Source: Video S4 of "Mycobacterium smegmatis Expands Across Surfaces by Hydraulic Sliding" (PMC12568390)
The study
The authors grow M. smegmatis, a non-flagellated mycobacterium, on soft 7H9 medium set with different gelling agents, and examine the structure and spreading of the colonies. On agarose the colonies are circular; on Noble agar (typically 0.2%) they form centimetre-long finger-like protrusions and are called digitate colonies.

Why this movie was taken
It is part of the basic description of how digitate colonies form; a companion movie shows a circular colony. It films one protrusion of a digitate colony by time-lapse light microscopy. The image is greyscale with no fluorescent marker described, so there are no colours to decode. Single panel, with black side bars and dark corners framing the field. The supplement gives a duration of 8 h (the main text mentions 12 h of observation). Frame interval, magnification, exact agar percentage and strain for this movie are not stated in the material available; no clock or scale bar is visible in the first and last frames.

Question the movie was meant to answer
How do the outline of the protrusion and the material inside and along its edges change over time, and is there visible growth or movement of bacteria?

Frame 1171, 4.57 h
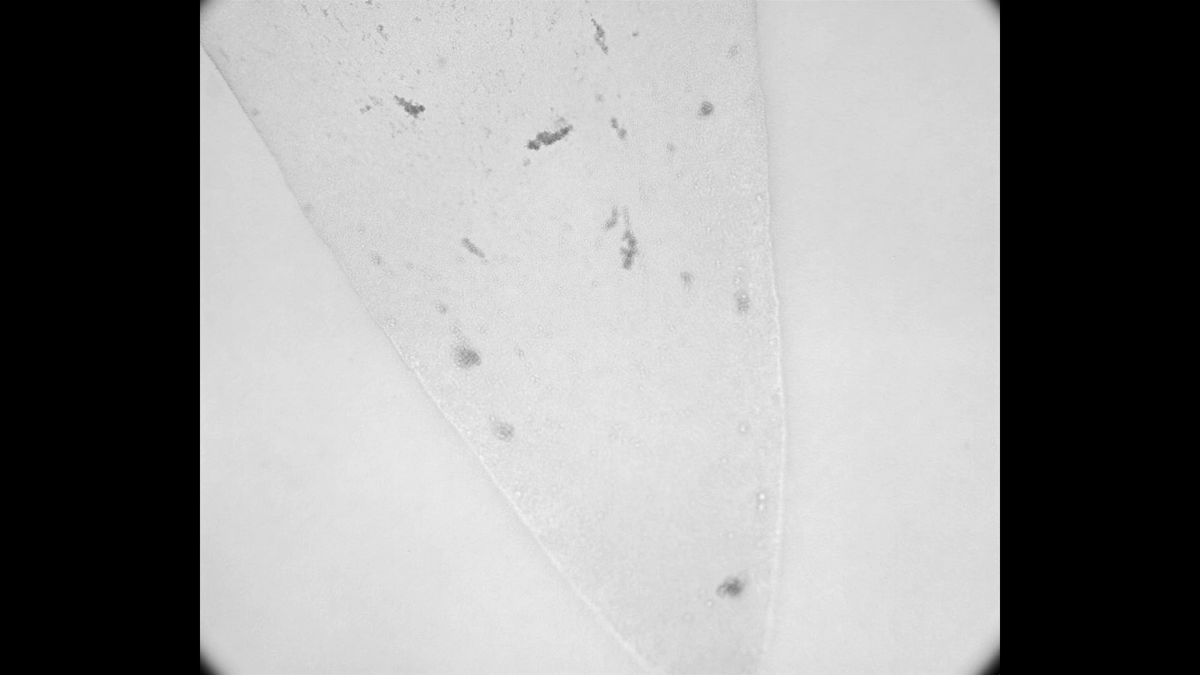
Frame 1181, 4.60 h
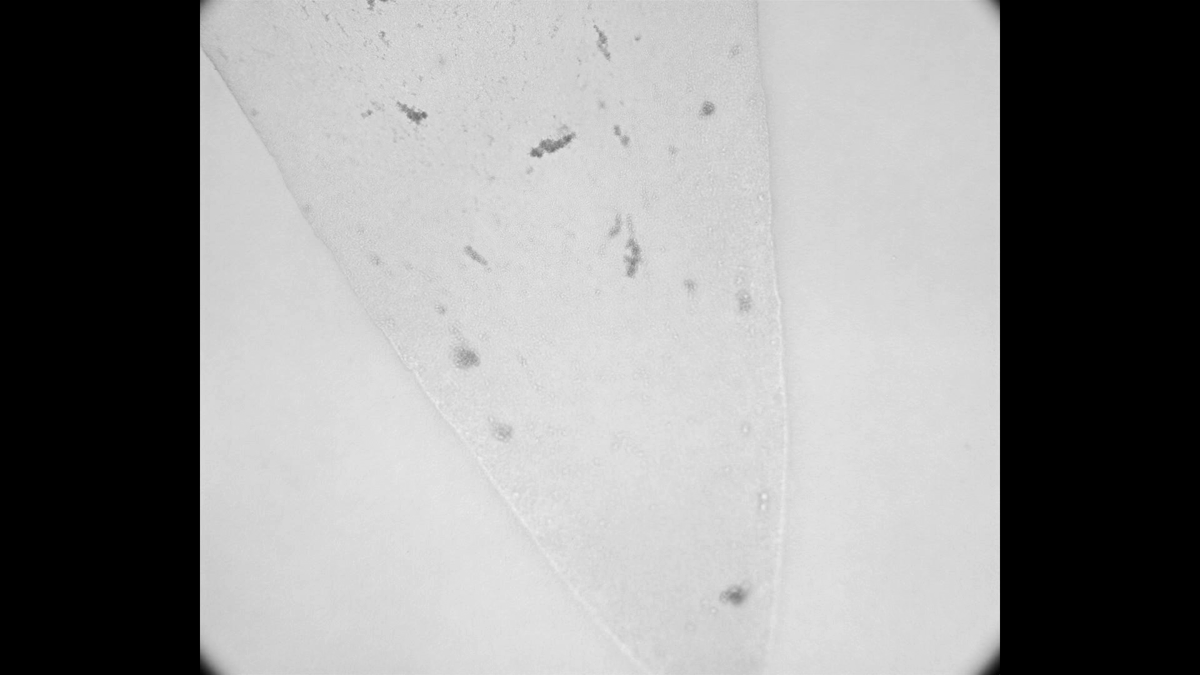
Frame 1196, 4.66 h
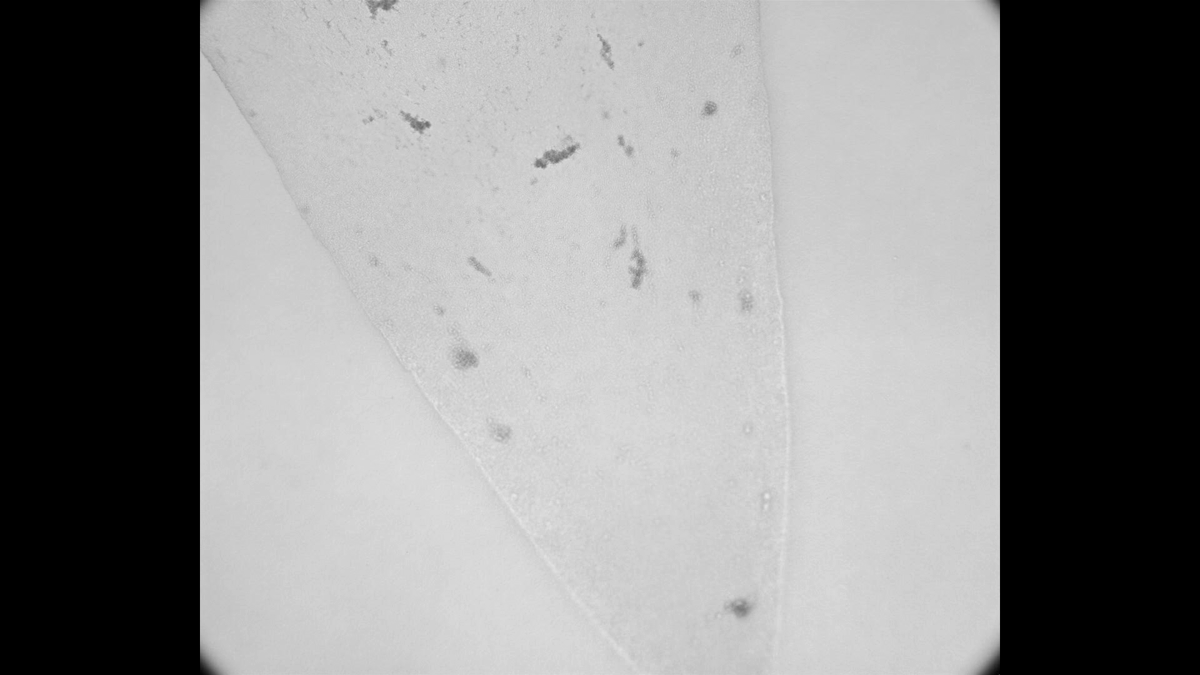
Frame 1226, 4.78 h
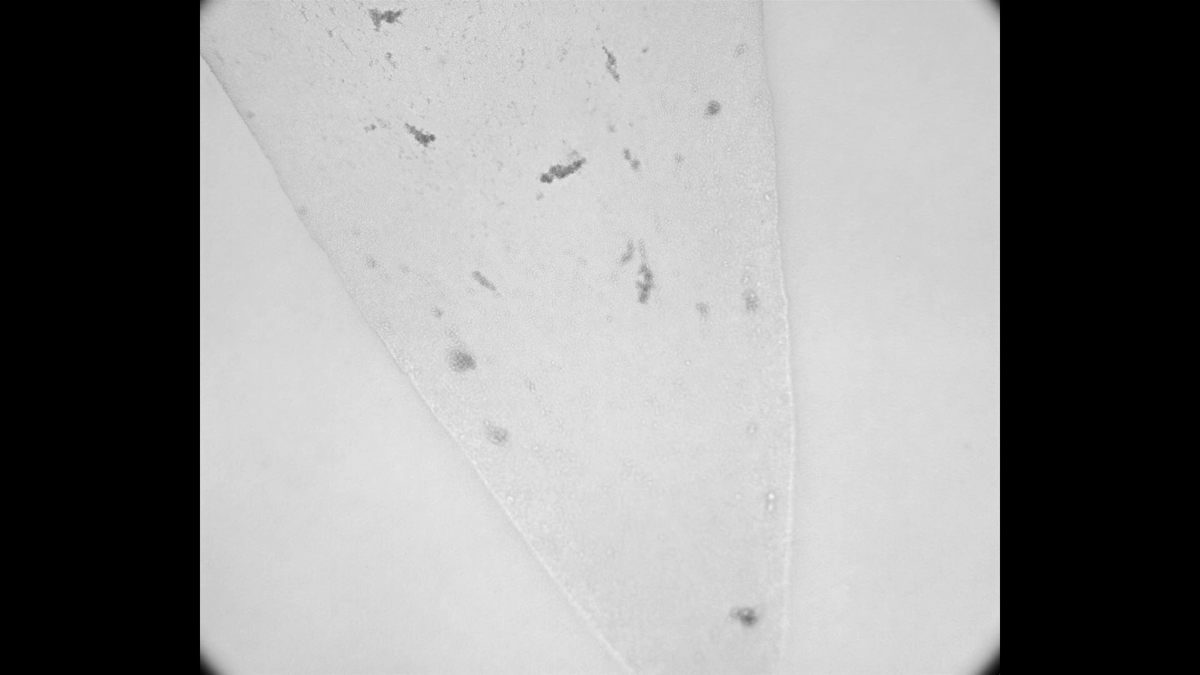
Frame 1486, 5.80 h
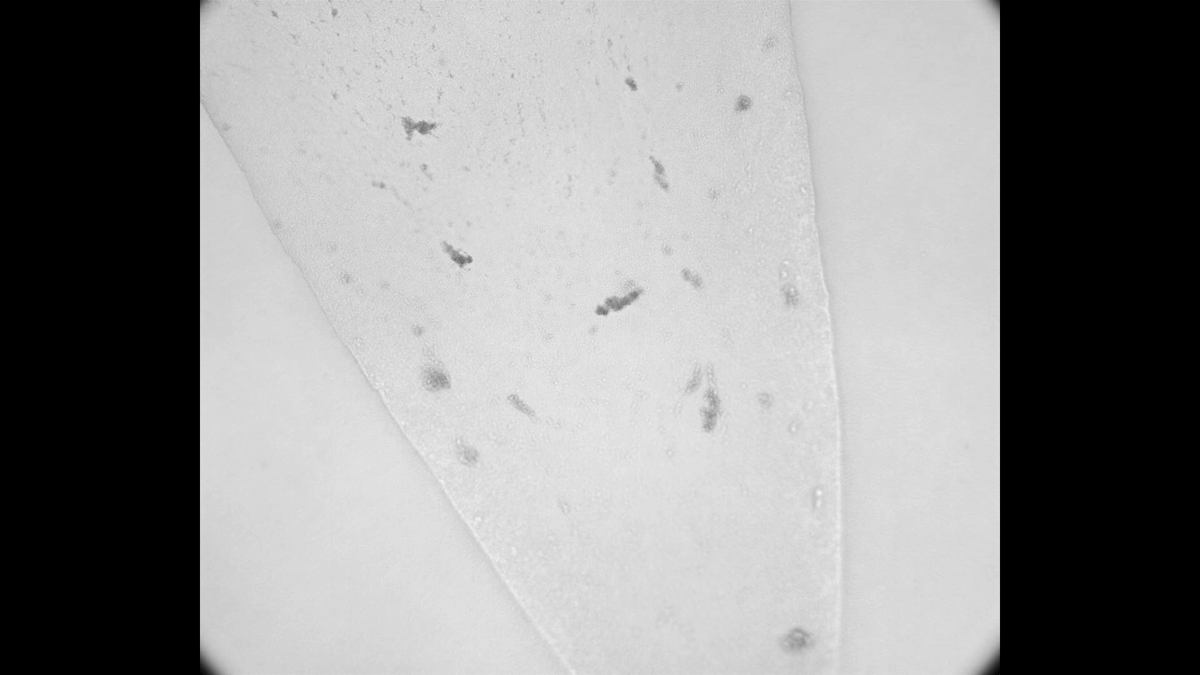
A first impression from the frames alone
Margin cells show almost no in-plane expansion for more than one nominal doubling time. Seen: over about 3.4 h, neighbouring captured clumps on the steep flank change spacing by only about 0-6%. The distance from captured clumps to the adjacent rim also barely changes, so nothing appears to be added outside them. On the longer flank, a small speck behind the large clump draws about 10-15% closer to it between about 3 h and 6.3 h (rough reading). Established: a three-hour doubling would more than double the area of a fixed-depth sheet in 3.4 h. Core clumps over the same period mostly spread apart, both along and across the axis. Inference: margin cells may be growth-arrested or starved, growing upward, or losing progeny inward, while expansion is confined to the core. Such a split between a quiet wall and an expanding core would be unexpected in a single sliding sheet.

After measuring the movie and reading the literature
Protrusion walls widen slowly; growth arrest not supported
In one film of an advancing protrusion, the bacterial walls hardly lengthen but widen by about 15-18% in 2.2 hours, and 9 of 10 clumps lodged in them darken much as clumps in the fluid core do, so the film gives no sign that the walls have stopped growing, although it cannot prove that they are growing.

The finger is a fluid core bordered by two bands of bacteria that slide apart as the tip advances. The first reader saw that clumps caught in these bands keep their spacing, and suggested that the wall cells had stopped growing. What cannot be tested here comes first: the movie has no growth reporter and no height information, and it shows one protrusion.

The spacing claim mostly holds. Settled clumps on the steep flank separate by 0.4-8% over 3.4 h, and the long flank changes by 2% end to end, although one pair there opens by 22%. The speck behind the large clump closes by 11% between 3.0 and 6.3 h, as the reader said. The claim about the rim fails: 8 of 9 measurable clumps move 6-33% farther from it. Dense tracking shows wall area rising 16-19% in 2.24 h, nearly all across the flank (x1.15-1.18) and little along it (x1.01-1.03), while the core spreads 40-44%. Synthetic growth was recovered within 1%, so the wall is truly slower but not still.

Two comparisons weaken arrest. First, darkness rises in 9 of 10 wall clumps and 9 of 9 core clumps, at median rates of 0.12 and 0.13 per hour. Two wall clumps go against this: R4 fades and R5 gains only 12%. Among the core clumps, C7 and C9 gain under 20%. In 6 of 6 clumps fitted, enlargement with slight blur beats blur alone, and synthetic blur without growth was correctly called blur in 2 of 2. I infer growth; accretion is untested, and clumps are only a proxy for the wall around them. Second, the round colony's edge, without a fluid core, also stretches only across its front (x1.15-1.19 against x0.99-1.02), so lack of lengthening is ordinary. That edge is faster, 0.10-0.16 per hour against 0.06-0.08 in the wall (calculated). Thickening could fill the gap, but wall darkness did not rise, a weak test that does not favour it.

The 3 h expectation is itself doubtful: the time-lapse temperature is not given, and the source cites 4-6 doublings in 2 days for sliding cells.

The paper already says that only the fluid core visibly expanded, that bacteria are pushed aside and condense, and that growth was probably too slow to see. New here are the numbers, and clump enlargement that disagrees with the reported absence of aggregate growth. Verdict: an overstated observation already in the source in words; growth arrest is not supported, though not excluded for the thin wall itself.

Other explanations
1. Margin growth-arrested or starved (reader's reading): about 15%. For: in-plane rate about half that of the round-colony edge and falling; R4 and R5 show little or no enlargement. Against: area still rises 16-19% in 2.24 h; 9 of 10 margin clumps gain darkness at rates like the core's. Clumps are only a proxy, so arrest of the thin wall itself is not excluded.
2. Passive mechanics only: the wall is pulled wider and clump enlargement is optical or accretion. About 20%. For: the stretch is across the rim whereas Fig 2a shows chains of cells aligned with it, so simple cell elongation would stretch along the rim; several core clumps blur. Against: blur-only fits lose in 6 of 6 clumps. Accretion is untested.
3. Vertical thickening at the full rate: untested. Margin darkness relative to agar does not rise (0.03 to about 0 at 30 px inside the rim), which speaks against it, but the signal is too small and illumination-dependent to rely on.
4. Loss of progeny inward: about 5%. The clump tracks show core objects such as C7 joining the margin and none going the other way; cell-level loss is untested.
5. Tracking insensitivity: excluded by the synthetic control.

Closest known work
Nearest: PMC12568390 (source, opened). Same: core expands, sides do not visibly, no growth seen. Left as new: the numbers (wall widens but does not lengthen, about half the round-edge rate) and clump enlargement in wall and core.
PMC9486643 (opened, passages): tracks features at B. subtilis colony edges, attributes expansion to division at the periphery, with slowing where biomass densifies. Differs in species and in lacking a fluid core.
PMC6491038 (opened, passages): two-phase theory of fluid uptake and edge-localised growth. Differs in having no finger with walls.
PMC9445300 (opened, passages): M. smegmatis sliding monolayers, colony areas only.
Martinez et al. 1999 was not found by search. The source cites it for no perceptible growth yet 4-6 doublings in 2 days (8-12 h each), which makes a 3 h expectation unsafe.
PMC9633063 and PMC9759580: abstracts only.

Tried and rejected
Margin darkness as a thickness measure: signal of about 0.03 or less, drifting with illumination. Dust specks as a non-growing contrast control: too faint, so the negative control is synthetic; the corner offset was steady at 10.5-11.5. Strain in the shear layer: large residuals. Thresholded clump areas: sensitive to blur and not used for the main claim (C8 shows no area gain there). Pairs of core clumps as a growth rate: -5% to +114%, because they ride a shear flow.

